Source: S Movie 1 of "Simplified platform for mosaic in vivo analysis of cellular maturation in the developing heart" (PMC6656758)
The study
The authors inject plasmid DNA mixed with a lipid transfection reagent into the space around the heart of chick embryos in the egg (Hamburger-Hamilton stage 16), so that scattered heart cells carry introduced genes while the rest stay unmodified. They test what can be expressed and measured in such mosaic hearts.

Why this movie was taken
It is part of testing a genetically encoded calcium sensor in a whole heart preparation. The heart was cotransfected with palmTagRFP (red, a membrane marker of transfected cells) and GCaMP6f (green, brighter when calcium rises); cells may carry either or both. The three panels are unlabelled; from their colours they appear to be, left to right, palmTagRFP, GCaMP6f and the merge. The methods give whole-heart calcium imaging on a fluorescence stereo microscope at 100 frames per second at room temperature; whether the movie keeps every frame is not stated. The age of this heart, the orientation and the scale are not given.

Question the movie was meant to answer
Does the calcium signal in the transfected heart change over time, and if so, where and when?

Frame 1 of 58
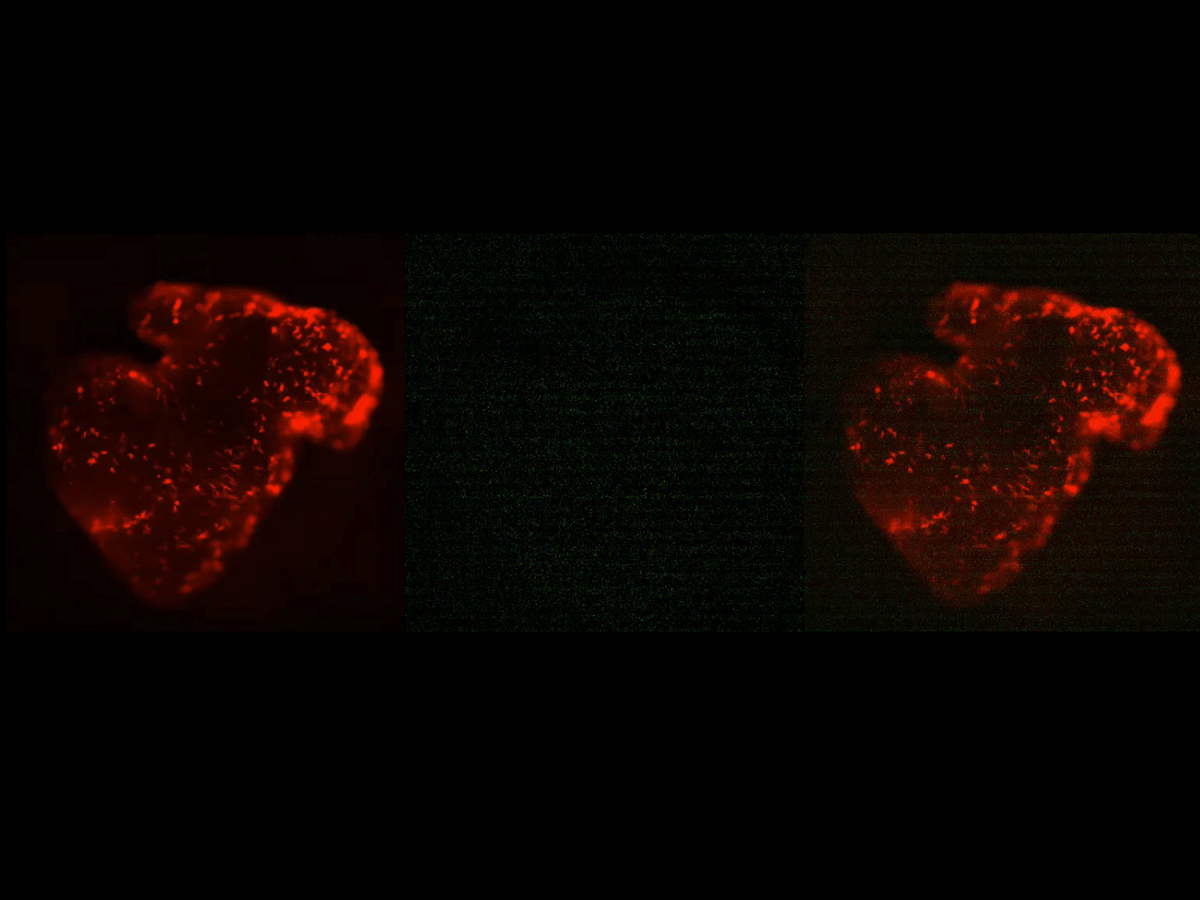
This is an embryonic chick heart in which scattered cells carry introduced genes among unmodified neighbours. In a working heart, an action potential spreads between cardiomyocytes through gap junctions and opens L-type calcium channels. The entering calcium, plus release from internal stores as these mature, drives contraction, and pumps and the sodium-calcium exchanger then clear it so the muscle relaxes. GCaMP6f brightens when it binds that calcium, so the experiment asks whether the transfected cells report such cycles, and whether they fire together or in sequence.

palmTagRFP, anchored in the membrane, shows which cells took up plasmid: many separate cells and small clusters across the broad, tapering chamber, probably the ventricle, and a denser population along the curved lobe beside its base, which could be atrium or outflow tract. The outer rim is especially rich, perhaps because DNA delivered around the heart reaches surface cells first, although the edge is also seen through more tissue. Some labelled cells may therefore be epicardial rather than muscle.

GCaMP6f shows only noise, with no heart outline. The simplest reading is that sensor-carrying cells are at resting calcium, between beats, where GCaMP6f is dim. One frame cannot exclude weak expression or subtraction of the resting signal; a later rise would show that working sensor is present.

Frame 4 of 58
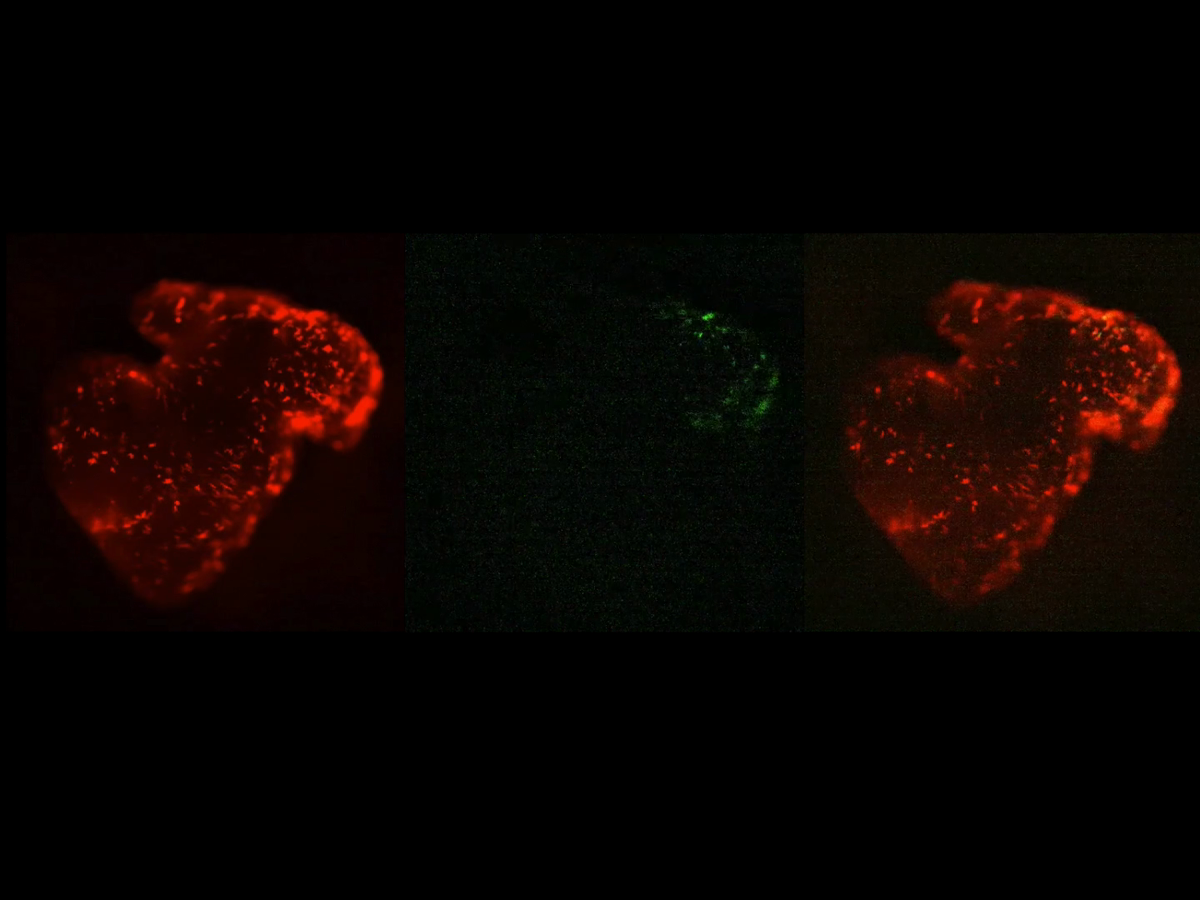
Cells in the curved lobe have begun a calcium transient while the broad chamber stays at rest. GCaMP6f appears faintly at the lobe's outer border by frame 2, is weakly present across much of the lobe by frame 3, and is clear in many cells and patches by frame 4. Such a nearly joint rise among scattered cells suggests one action potential passing through coupled muscle, including unlabelled neighbours, and opening calcium channels. The border looks first, but a cell with more sensor also crosses the noise first, so this does not show where the impulse entered.

The silent chamber does contain palmTagRFP-positive cells, though their sensor content is still unproven. Lobe-first activation favours atrium over outflow tract, with the ventricle probably waiting behind slow atrioventricular conduction. The lobe's far arm is also dark and may be a separate region.

The lobe is already contracting: between frames 2 and 4 the area its palmTagRFP-marked cells enclose shrinks by about 3.5%, and the still-dark arm slides toward it by about 1% of the heart's length. Calcium normally rises before force, so shortening this early suggests that GCaMP6f trails the true calcium; most of the purified sensor's rise takes about 18 ms to reach half at 20 °C (PMC5138832).

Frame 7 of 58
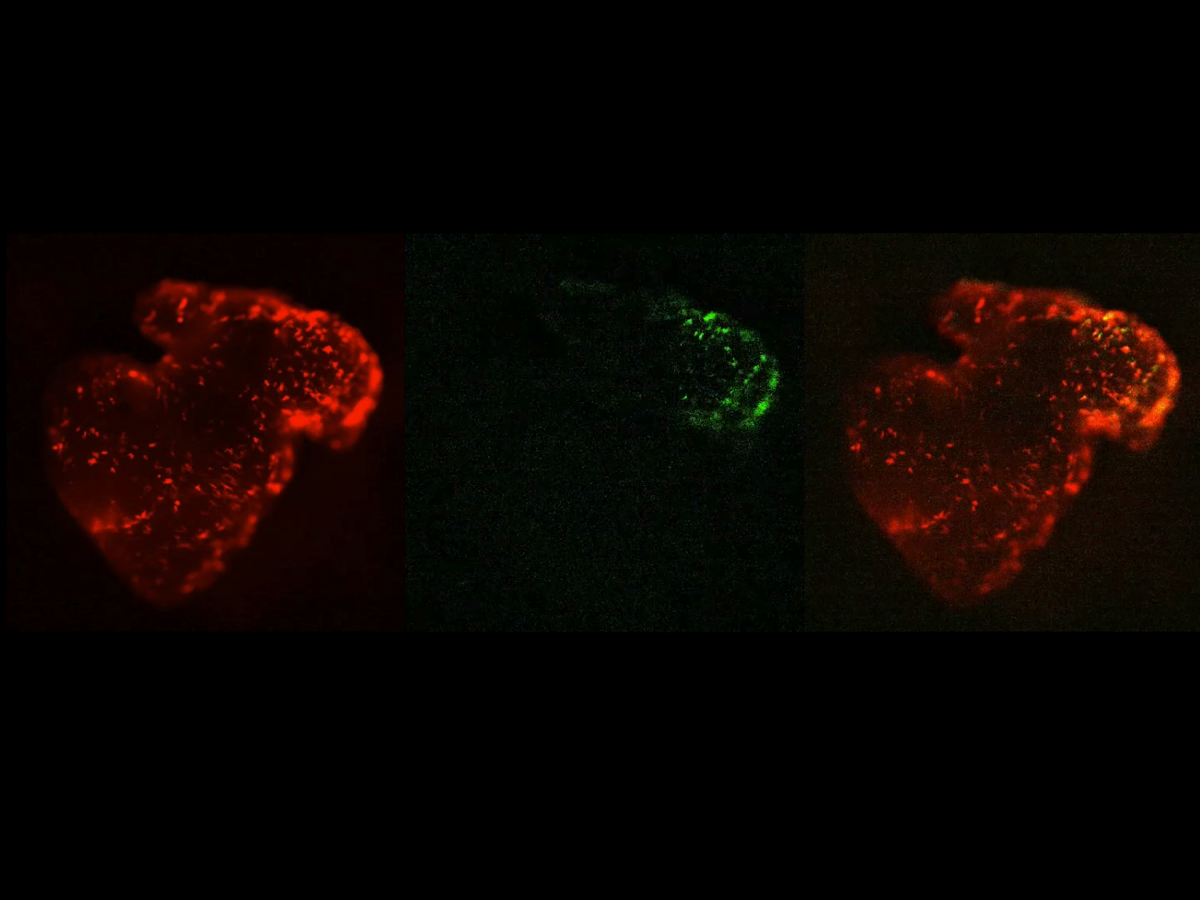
The lobe's cells are still loading with calcium, and the transient now reaches its far arm. The same cells and patches lit at frame 4 brighten together, with their largest gains between frames 5 and 7, so the upstroke is still steep. Calcium entry and release would be well ahead of removal, though GCaMP6f's own binding time also smooths and delays the rise.

The far arm gains a faint signal along its upper edge at frames 5 to 6 that persists at frame 7, after the main lobe. It may therefore be atrial tissue reached later by the same wave, making my suggestion of a separate region less likely; sparse sensor could also delay its detection.

The lobe's muscle is shortening as it loads: the area enclosed by its palmTagRFP-marked cells is now about 6% smaller than at frame 2. The arm has been drawn toward it by about 1.5% of the heart's length without shrinking, so it is probably being pulled by the lobe before its own contraction. Embryonic atrial appendages are strongly contractile in other chick hearts (PMC6889516).

Many responding cells overlap palmTagRFP, consistent with cotransfection. The broad chamber remains dark and its cells barely move, which still fits a ventricle awaiting delayed conduction, but does not prove it.

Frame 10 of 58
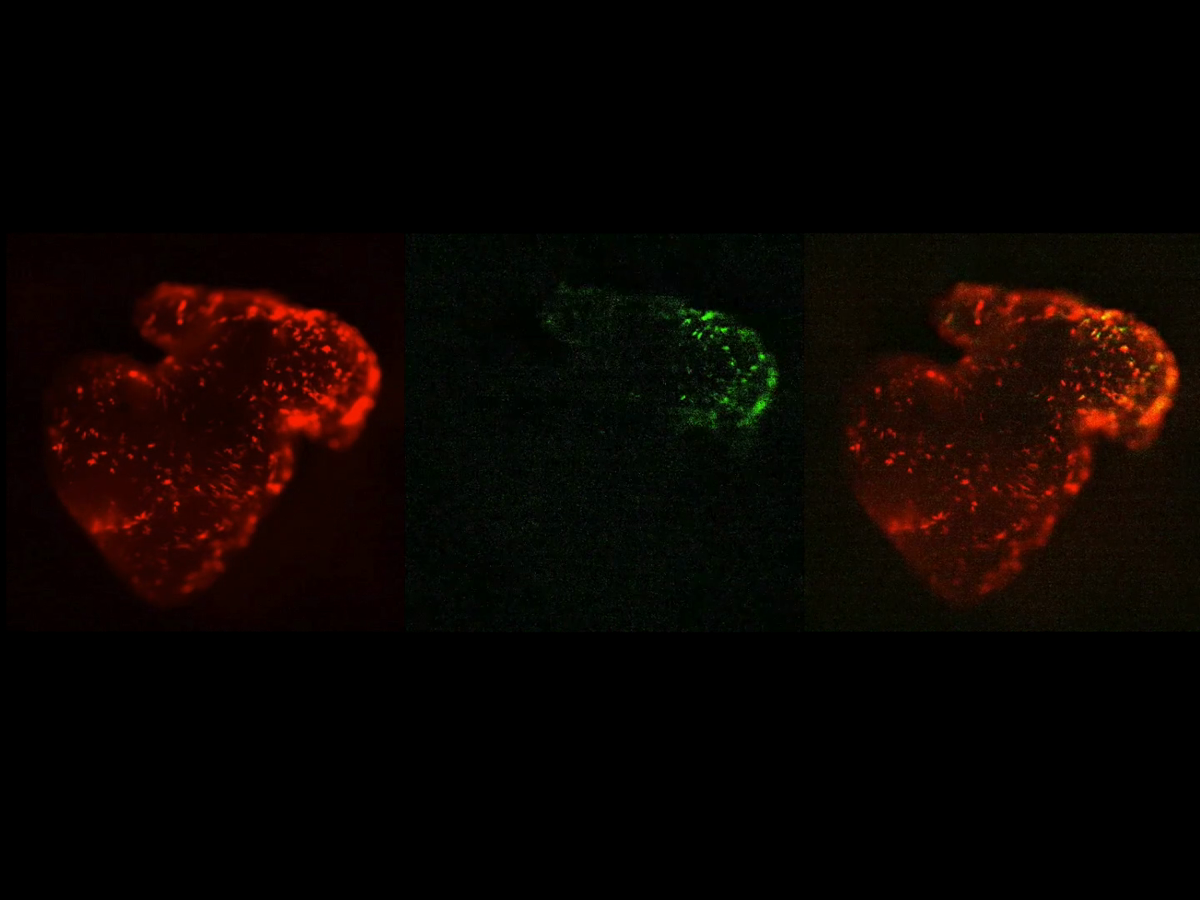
The far arm of the lobe is now taking up calcium in its own right, several frames behind the main lobe, whose transient has levelled off near its peak. GCaMP6f in the arm is still faint through frame 8, then strengthens at frames 9 and 10 until it traces the arm's tip and the stretch leading back to the lobe. The main lobe's cells stay about as bright throughout, so calcium entry and removal may be nearly balanced there, or the sensor may be releasing calcium slowly.

This sequence strengthens the case for one excitation spreading from lobe to arm. If both are atrial, the arm could be the opposite atrium activated later, although thinner tissue or less sensor would also delay detection.

Movement supports a real delay. The lobe is at its smallest around frames 7 to 9 and is just starting to re-expand, while the arm, until now only pulled along, begins to shrink at frames 9 to 10 as its own GCaMP6f rises. Uneven sensor cannot explain that later shortening. The broad chamber remains silent, as expected if conduction to a ventricle is still delayed.

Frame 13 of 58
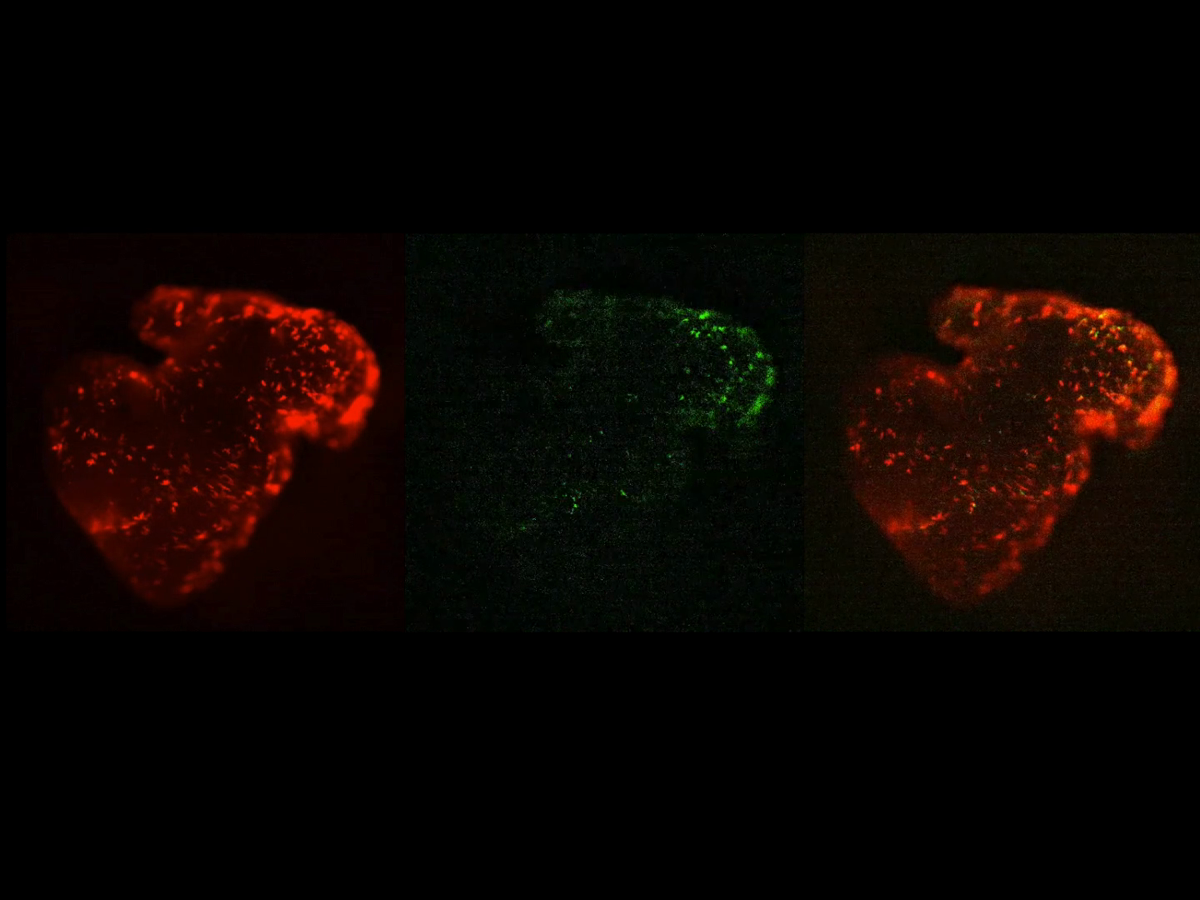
The broad chamber has now begun its own calcium transient, as expected if excitation crossed from the lobe after a pause. A few cells in its middle brighten in GCaMP6f at frame 12, and by frame 13 more join across the central wall, with a faint haze reaching the flank below the lobe. This shows that the chamber carries working sensor and had been at low calcium, which strongly supports atrium, then ventricle. The lag is about ten frames, or about 100 ms if every frame was kept, plausible for slow atrioventricular conduction; late-embryonic chick hearts at 37 °C are reported at roughly 130 to 140 ms (PMC11427115).

Averaged over each region, the central wall and lobe-side flank rise together, while the far flank is weaker and the tip and upper wall are near rest. That could reflect a conduction route reaching this part of the wall first, but one surface view cannot settle base-to-apex against apex-to-base order.

The chamber's palmTagRFP-marked cells start to shift as calcium rises, the first sign of ventricular shortening. The arm is contracting too, about 4% smaller than at rest. The lobe is the reverse: its cells dim, even when followed as they move, and it has regained about half its lost area, so calcium removal and relaxation are under way there.

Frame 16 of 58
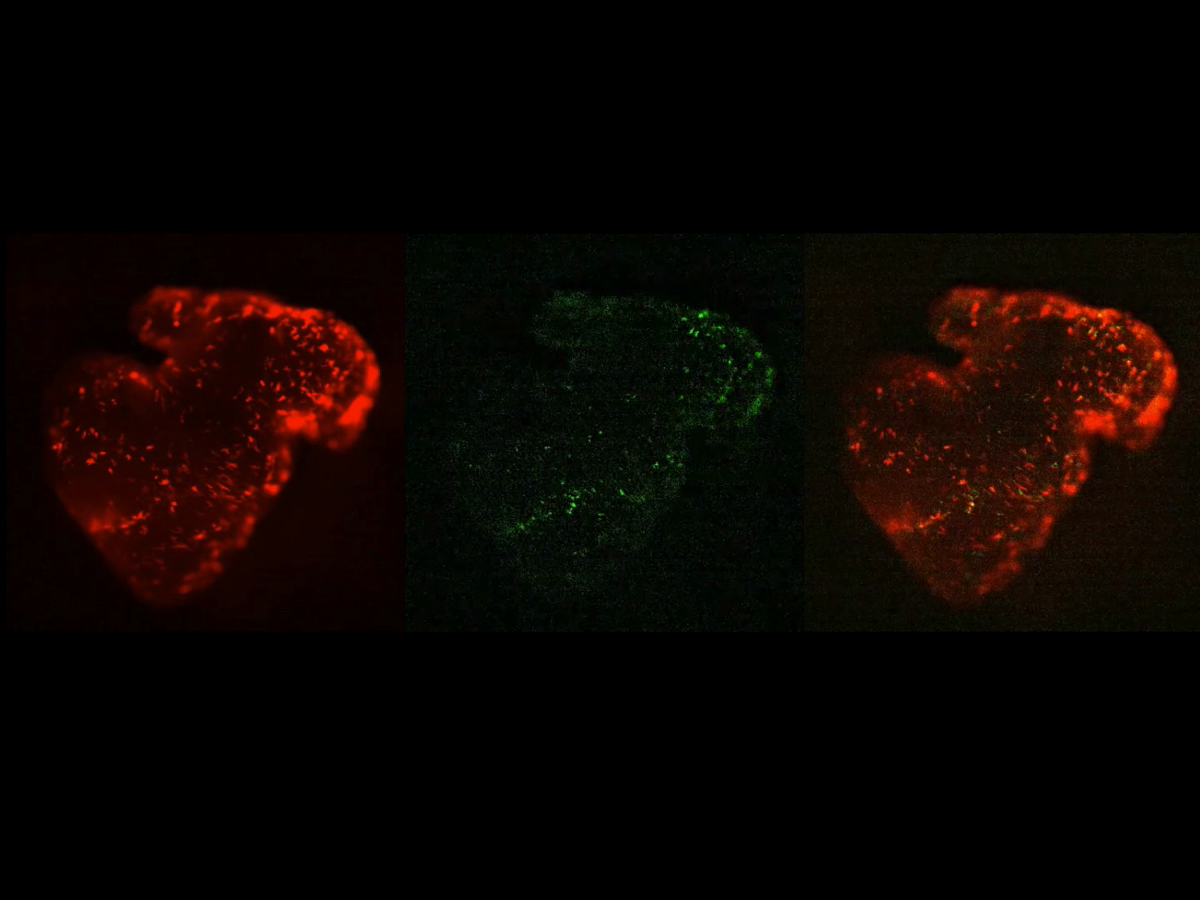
The ventricle-like chamber is recruiting more muscle into its calcium transient while the lobe recovers, so the two chambers are now in opposite phases of the same beat. The central cells and the flank below the lobe keep brightening in GCaMP6f side by side. The far flank follows, and by frame 16 a fainter signal reaches the tapering tip, with the upper wall weakest. The tip lags the centre by about two to three frames even when each region is scaled to its own brightness, so activation probably spreads outward from the central and lobe-side wall. The haze between bright cells is probably dimmer or deeper sensor-carrying muscle, plus scattered light.

The lobe's cells fade more slowly than they rose, and not quite together: its outer border is dimming ahead of the interior, though both rose at the same time. That fits gradual calcium removal by SERCA and the sodium-calcium exchanger, slowed at room temperature, with GCaMP6f's own calcium release adding lag. The lobe's area is already almost back to rest while about half its signal remains, as expected if the sensor trails relaxation. The far arm remains lit, consistent with its later start.

The chamber is now contracting weakly: its central cells have moved toward the far flank by nearly 1% of the heart's length, and its upper wall is shrinking.

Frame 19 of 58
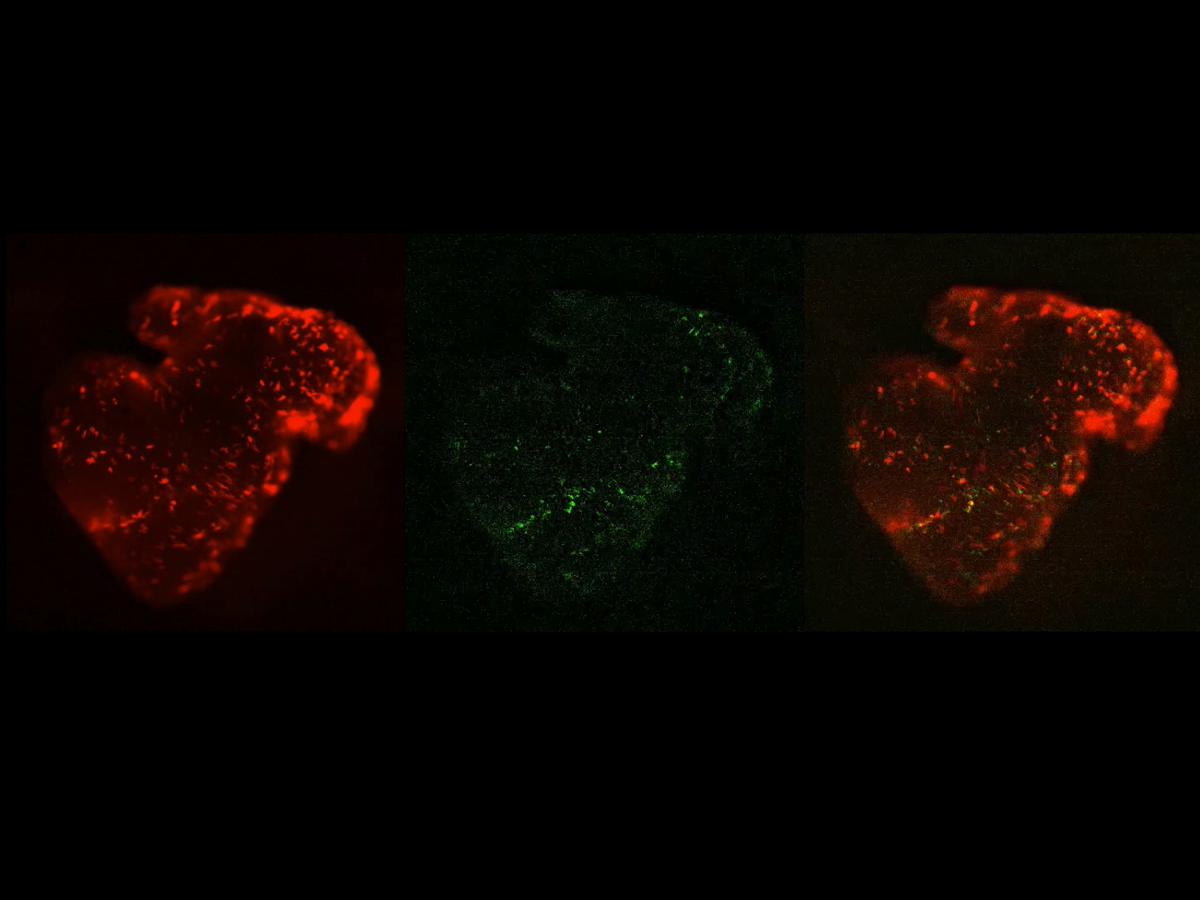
The ventricle-like chamber is now carrying most of the heart's calcium signal, while the lobe has cleared much of its own. In the chamber, GCaMP6f strengthens slightly in the central cells, and faint points and haze become more evident by frame 19 along both flanks, in the upper wall and toward the tapering tip. Excitation has therefore probably reached all of this wall. The slow gain in already active cells suggests calcium entry and release still slightly exceed removal, although sensor lag would also stretch the rise.

The lobe keeps about a third of its peak signal. Its outer border has faded furthest, leaving bright cells near the top. The border was as bright as these cells at the peak, so sensor amount alone does not explain why they last; calcium may be cleared a little later there. The far arm, which started later, is also behind in recovery and still holds roughly 60% of its peak, faint but outlining its tip.

The chamber's palmTagRFP-marked cells show shortening alongside the calcium rise: the upper wall has shrunk by several percent, while the tip, last to activate, is if anything slightly stretched. The overall change is small, so force is weak, or much of the motion is out of the plane seen here. The lobe, by contrast, is back to its resting size.

